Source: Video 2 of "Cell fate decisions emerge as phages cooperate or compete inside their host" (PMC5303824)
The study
The authors infect live Escherichia coli (MG1655) with two fluorescent reporter versions of bacteriophage lambda and follow single cells to study how phages choose between the lytic and lysogenic pathways.

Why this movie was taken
It is part of the basic description of the four-colour reporter system. The "blue phage" carries mTurquoise2 (blue) fused to the capsid protein gpD, a lytic reporter, and mKO2 (yellow) expressed downstream of cI, a lysogenic reporter. The "green phage" carries gpD-mNeongreen (green, lytic) and mKate2 (red, lysogenic). gpD fusions also label infecting particles. Overlap of blue and green looks cyan; yellow and red looks orange. Six panels (a-f) show example cells as overlays of phase contrast and fluorescence. The cells probably come from infections with a 1:1 mix of both phages; the caption does not say so. Cells are on M9 maltose agarose at 30 °C, imaged every 5 min; the printed clock runs from 1 to 191 min. Time zero is typically about 15-20 min after cells were moved to 35 °C. Scale bar 2 µm.

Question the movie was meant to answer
In each cell, which reporters appear, when and where, and what happens to the cell?

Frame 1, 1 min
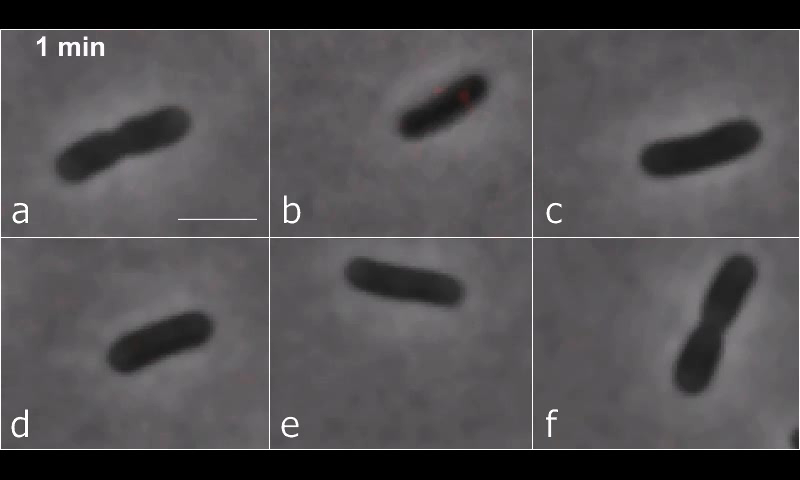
Each E. coli cell here is a host in which infecting lambda genomes will either kill it or settle in. From other work, lambda binds the maltose porin LamB, ejects its DNA, which circularises, and starts early transcription from pL and pR. If CII accumulates, it drives cI and integrase expression; CI then represses the lytic promoters and the phage DNA can integrate. If Q builds up first, late transcription produces capsid proteins, including gpD, and then the holin and endolysin that burst the cell. gpD-mTurquoise2 or gpD-mNeongreen therefore reports late lytic expression from one phage or the other, while mKO2 or mKate2 reports transcription through cI. With both phages probably mixed, a cell could show one phage's programme, both, or lytic and lysogenic signals together.

At 1 min the decision has not become readable. All six cells are intact, phase-dense rods, and those in a and f are constricted at midcell, so the division machinery has recently been at work. No cell shows a convincing reporter signal: one small mKate2-channel speck lies over b near a pole, but similar specks lie in the agarose around it, so it is probably background. Infecting particles are not visible either. In the study's whole-field movie, attached particles appear in the opening image but not in the time-lapse frames that follow, so their absence here says nothing about which phages entered. Early phage transcription may already be running, unreported.

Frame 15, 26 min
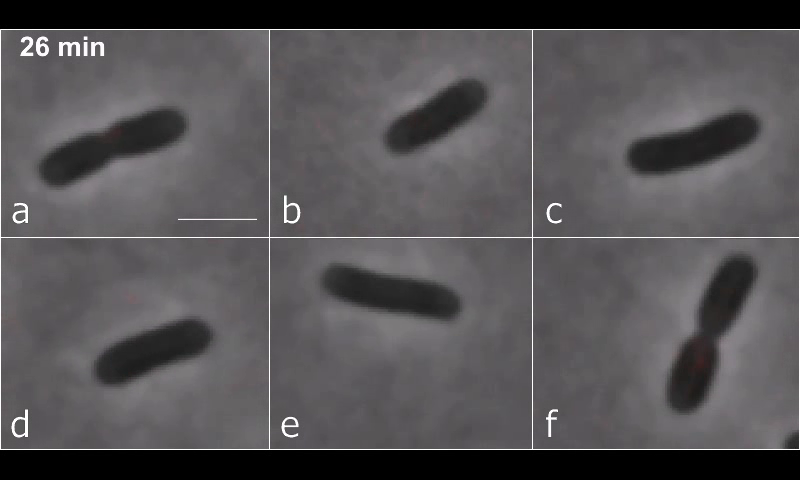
The infected cells keep growing while the phage decision stays mostly hidden. All six rods lengthen by roughly 10-20% over 25 min and remain phase-dense, so host metabolism and wall synthesis continue and no cell has lysed. In f the constriction deepens, from about two-thirds to under half of the cell width, until the two halves are joined only by a narrow neck, so infection has not stopped that division. In a the neck stays about 0.65 µm wide while both halves lengthen, so its division is progressing much more slowly or has stalled.

The first possible reporter signal is in f: faint mKate2 appears inside the cell by 21 min and is clearer at 26 min, mainly in one half. If it strengthens, the green phage has probably begun transcribing through cI there, and both halves may inherit the products. The weak mKate2-channel traces in a and b are still close to background. No cell shows gpD-mTurquoise2 or gpD-mNeongreen, so late lytic expression is either not running or not yet detectable; translation and fluorophore maturation delay every reporter.

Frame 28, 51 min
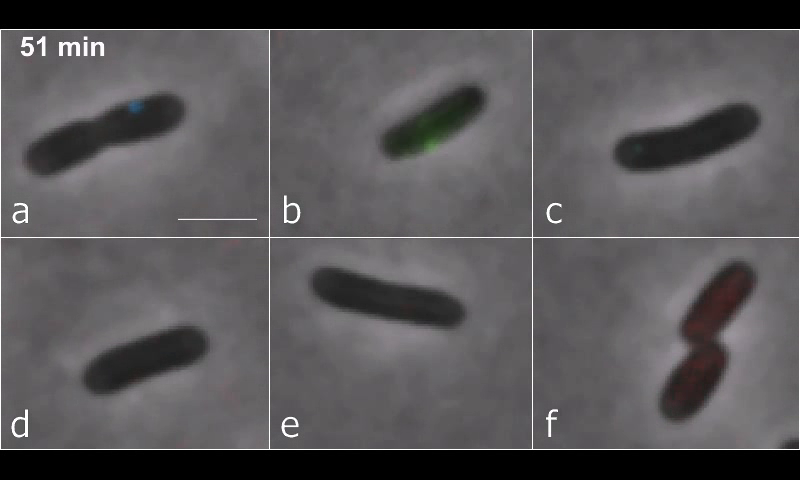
Three cells have now separated into different programmes. In f the green phage's cI transcription has become established: mKate2 strengthens in both halves, so its earlier bias to one half was probably flicker. The halves now bend against each other at a very narrow junction, so division is finishing or finished, compatible with the lysogenic path, although integration itself is unreported.

Late lytic genes switch on in a and b, both first detectable at 41 min. Cell a makes gpD-mTurquoise2 as one brightening focus within one half, while its midcell constriction does not advance and its neck stays about 0.7 µm wide. Cell b makes gpD-mNeongreen more broadly, with a brighter patch along one side, and barely elongates. The local signal probably marks where phage DNA is replicating and transcribed, or where gpD is binding new capsids; an infecting particle is less likely, given the steady rise.

In c, a faint gpD-like focus near one pole at 51 min is tentative. Cells d and e remain undeclared, although e has a trace of mKate2-channel signal barely above background, and no cell has lysed.

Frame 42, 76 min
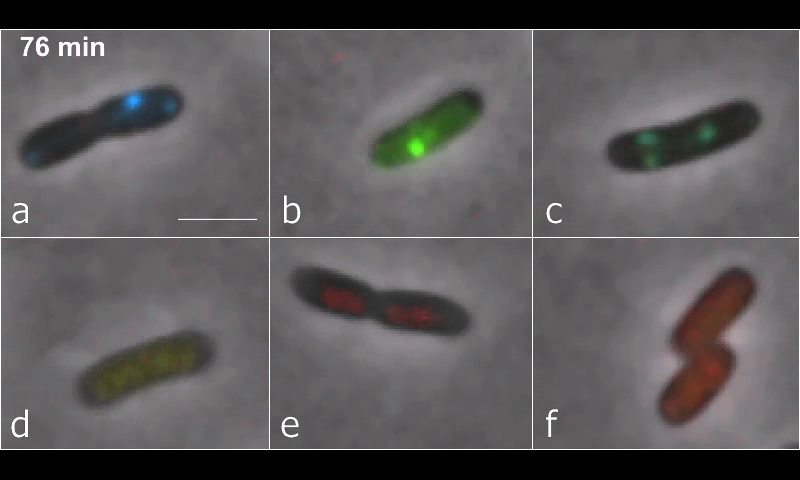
All six cells have now declared a programme, and c and f appear to run both phages at once. In c, the polar focus persists and the late genes of both phages have switched on: gpD foci that overlap in mTurquoise2 and mNeongreen multiply from 61 min, with little diffuse signal, probably at several phage DNA or capsid-assembly sites. Cell a adds a gpD-mTurquoise2 focus at each pole by 66 min, weakest in the far half. Either gpD or phage genomes cross the constriction, or blue phages are active separately in each half; the movie cannot tell which. Cell b fills with gpD-mNeongreen around one dominant focus.

The blue phage takes the lysogenic path in d, where mKO2 rises through the cell from about 56–61 min. In e, mKate2 from the green phage is first detectable at about 56 min and by 71-76 min builds in both halves while a midcell constriction forms, so the host still grows and divides. In f, mKO2 joins mKate2 from about 66–71 min, so the earlier green-phage-only reading was incomplete; its lag may reflect later cI transcription or slower maturation. No cell has lysed.

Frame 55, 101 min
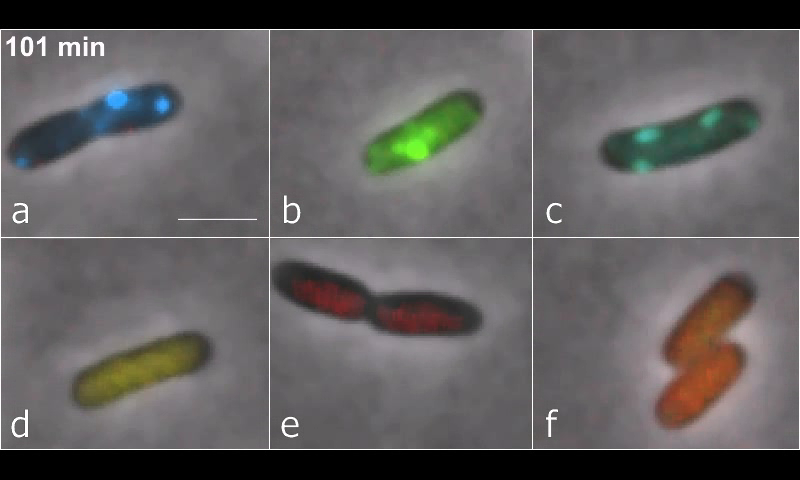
Late gene expression now loads the lytic hosts with capsid protein. In a and b the gpD foci enlarge and brighten, and the cytoplasm around them fills, which suggests gpD is being made faster than it is captured at those sites. In a, the constriction still does not narrow, and the half with the two brightest foci stays richer in gpD-mTurquoise2: even the signal between foci falls severalfold across the neck. Light spread from the foci adds to that step, but gpD may pass poorly between the halves or be captured before it spreads. In c, diffuse signal from both gpD fusions rises from about 86 min and a focus appears at the far pole by 91-96 min, so both phages' late genes stay active. Capsids are probably accumulating, but a–c keep their envelopes, so the lysis threshold has not been reached.

The cI-reporting cells diverge. Cell e elongates most, by roughly a fifth, and its constriction narrows as mKate2 builds. Cell d accumulates mKO2 but lengthens by only about 5%. In f, mKO2 rises equally in both daughters and gains on mKate2, which is lower in one of them, suggesting that the green phage's product or expression is unequally shared; the daughters slide further alongside each other, supporting completed division.

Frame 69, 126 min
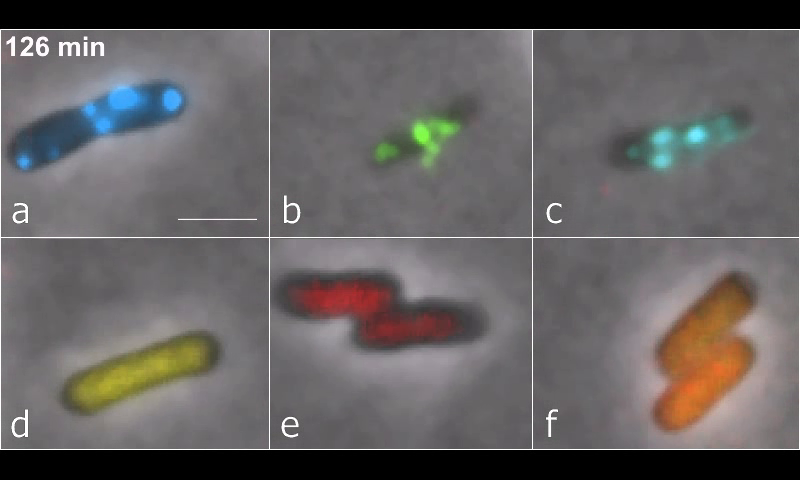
Cells b and c cross the lysis threshold while a, d, e and f stay intact. Between 106 and 111 min b loses its phase-dense body and diffuse gpD-mNeongreen within one 5-min step, and c follows between 111 and 116 min. From other work, holin abruptly opens the inner membrane, endolysin cuts the wall and spanins disrupt the outer membrane, giving a sudden burst that leaves a pale, rod-shaped ghost [PMC10865782]. Soluble contents escape, but gpD clumps persist, a few just outside b's former outline; they are probably capsids or gpD aggregates held in debris. In c both gpD fusions remain together, so the two phages' products leave one host; mixed capsids are possible but unresolved. In c's remains mTurquoise2 brightens by about 40% in 10 min while mNeongreen does not, probably because gpD-mTurquoise2 made before lysis is still maturing.

Cell a declared as early as b, yet adds gpD foci beside its unclosed constriction without bursting, so lysis timing varies between cells.

Cell e divides: its daughters slide apart at the septum, both carrying mKate2, one more brightly. Cell d brightens in mKO2 and lengthens by about 14%, faster than before, and f's daughters keep growing with both cI reporters, consistent with lysogeny.

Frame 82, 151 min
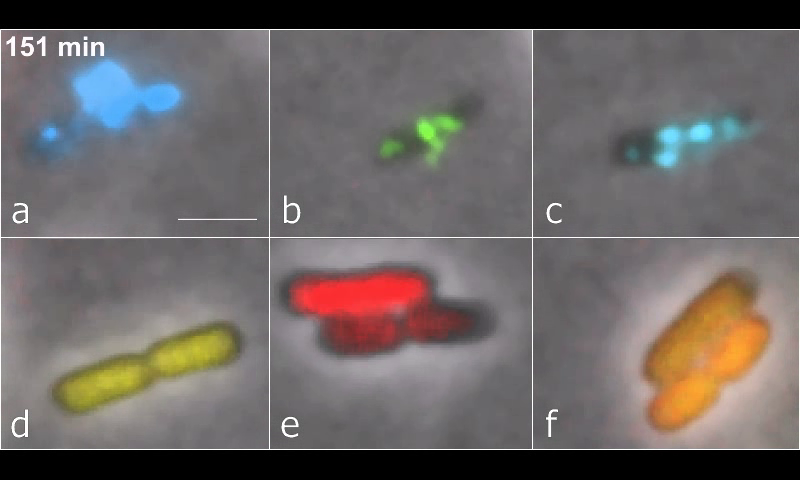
Cell a finally bursts, and the cI-reporting lineages keep proliferating. Between 126 and 131 min both halves of a lose their phase-dense bodies within one 5-min step, so they still shared an envelope or cytoplasm, or reached holin triggering together; their unequal gpD up to lysis argues that any exchange was limited. A large gpD-mTurquoise2 mass remains mainly in the gpD-rich half and bulges past the former sidewall, probably capsids or aggregates held in debris; its bright, clipped display prevents counting particles. The remains keep changing in brightness although synthesis should have ended: mTurquoise2 rises by roughly a third in a and two-thirds in c, while b's mNeongreen stays level. Delayed mTurquoise2 maturation probably explains this.

In e the sisters diverge: one accumulates mKate2 steeply, while the other stays dim and constricts into two. The bright sister probably kept an actively transcribed green-phage genome, perhaps integrated, while the dim lineage may mostly be diluting inherited mKate2. Different genome copy number or expression could also explain this.

Cell d lengthens by about a fifth and constricts deeply at midcell with mKO2 in both halves, so its earlier slow growth was not an arrest. In f, the brighter daughter pinches into two lobes that both carry mKO2 and mKate2, while its sister elongates.

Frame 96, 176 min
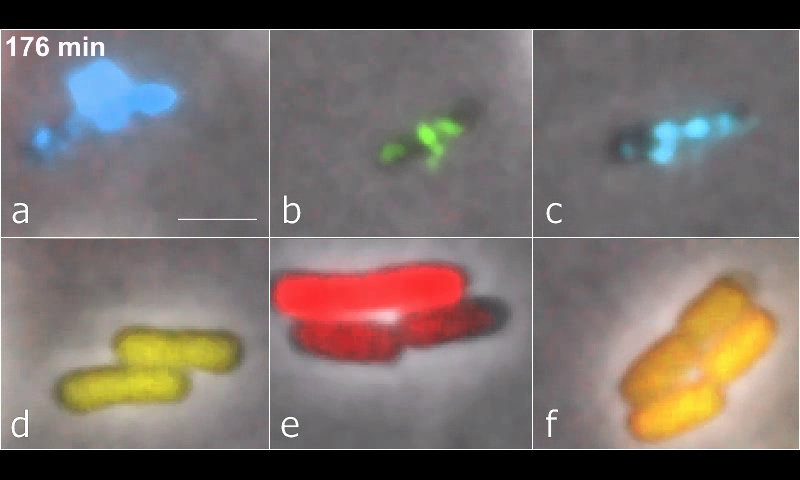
The cI-reporting hosts keep growing and dividing without bursting, as expected if CI is holding the lytic promoters off. Cell d completes its division: the daughters break alignment by 156 min, slide alongside each other and lengthen by about a third, both with similar mKO2. Because growth does not dim mKO2, the blue phage's cI transcription probably continues in both.

In e, the mKate2-bright sister lengthens by nearly a third without dividing. The two dim sisters also elongate, yet their mKate2 clearly rises, by at least half in each. Glow from the saturated neighbour is too weak a few tenths of a micrometre away to account for all of it. That argues against the earlier dilution-only idea and favours continuing expression, or slow maturation of mKate2 made before division; mKate2 matures slowly in yeast [PMC8938947].

In f, the brighter daughter's lobes become separate cells, and its sister pinches at midcell by 176 min. All keep both reporters, and mKO2 still rises, so blue-phage cI expression probably continues; the brightest cells reach the display ceiling in the mKate2 channel, so the balance between the two phages cannot be judged.

In the lytic remains, c's mTurquoise2 rises by about another quarter, while a's levels off and b's mNeongreen fades slightly, consistent with capsids or aggregates trapped in debris and still maturing.

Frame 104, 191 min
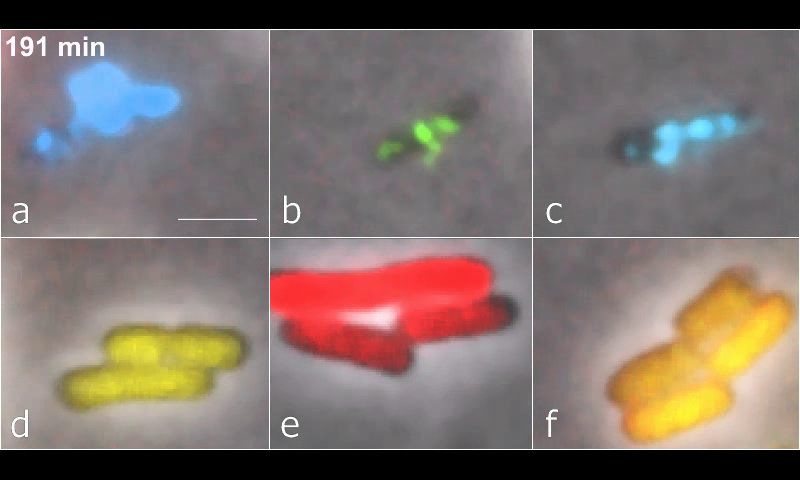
The cI-reporting lineages continue into another round of growth, and none reverts to lysis, as expected if CI still represses the lytic promoters. In d, both daughters lengthen by roughly 10-20%, and a midcell notch appears in one by 186-191 min, so its next division is probably beginning; mKO2 stays similar in both. In f, the dimmer sister's pinch deepens and its halves bend apart, leaving four nearly or fully separate cells. All carry both cI reporters; mKO2 still rises modestly, while mKate2 is clipped in the brightest cells, so the shift in hue does not show that the green phage is falling behind.

In e, the mKate2-rich sister grows beyond the field without a clear septum, though saturated signal could hide one. The dim sisters elongate and swing apart. mKate2 holds in one and brightens further in the other, partly through glow, and both remain below the clipped sister. The inequality therefore persists, but the dim lineage is not losing the reporter.

The gpD-rich remains of a–c change little, except for a further small gain in c's mTurquoise2. These six hosts therefore end as three lytic and three lysogenic-like outcomes, with c and f showing two phages following the same pathway; integration itself remains unreported.

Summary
Lambda either silences its lytic genes through CI and persists in a growing host, or expresses late genes, builds capsids and lyses the cell. Six intact E. coli show no convincing reporter at 1 min. Late expression becomes detectable in a (gpD-mTurquoise2) and b (gpD-mNeongreen) at 41 min, and in c with both fusions by 61 min, after a faint focus from 51 min. gpD accumulates as foci over a rising diffuse pool. Lysis is abrupt: b bursts at 106-111 min, c at 111-116 min and a at 126-131 min. The gpD-rich remains then stay in place, with mTurquoise2 still brightening for tens of minutes in a and c while b's mNeongreen fades slightly.

The other hosts report cI transcription: mKate2 in f from about 21-26 min, joined by mKO2 at 66-71 min; mKO2 in d from 56-61 min; and mKate2 in e from about 56 min, in both halves by 71-76 min. These cells keep growing and dividing to 191 min, as expected if CI represses lysis. By then d has two cells, e three and f four nearly or fully separate cells.

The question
The movie answers this clearly for reporters and cell fate, partly for the underlying phage decisions. Cells a, b and c make gpD-mTurquoise2, gpD-mNeongreen and both, respectively, in foci plus cytoplasm (51-101 min), then lyse (a last, by 131 min). Cells d, e and f carry mKO2, mKate2 and both, largely throughout the cytoplasm (101 min), and proliferate (151-191 min). No host clearly mixes lytic and lysogenic reporters. Infecting particles are not visible in these time-lapse frames, so a silent second phage in a, b, d or e cannot be excluded. Integration is unreported, and six chosen examples give no outcome frequencies.

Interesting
First, e's daughters diverge sharply in mKate2 after division (from 126-151 min). One may have inherited more transcribing phage genomes, or an integrated copy. The dim lineage is not simply diluting an inherited pool, because its mKate2 rises while it grows (151-176 min), through continuing expression or slow maturation. The divergence is clear, though saturation prevents a ratio; the cause is a guess. Labelling phage DNA and the attB site while tracking unsaturated mKate2 would test it.

Second, a's constriction is present at 1 min, yet its neck stays about 0.6-0.7 µm wide until lysis, whereas f finishes dividing. Lytic development may block division: lambda Kil, expressed early from pL, inhibits FtsZ ring assembly within minutes [PMC3961180]. With one such cell, confidence is low. Comparing kil-deleted phage and imaging labelled FtsZ would test this.

Third, the shared signal in c shifts steadily from greener towards mTurquoise2, beginning well before lysis (by 86-111 min) and continuing after it to 191 min. Slower mTurquoise2 maturation is the best explanation: mTurquoise2 also brightens after lysis in a and in the study's other movies, and it takes about 67 min to half-mature in yeast against 12 min for mNeongreen [PMC8938947]. Later blue-phage expression could add to the shift before lysis, and mNeongreen fading after it. The shift is fairly certain in this overlay; its cause is probable, not shown. Raw channel intensities, maturation controls and swapped fluorophores would separate these.

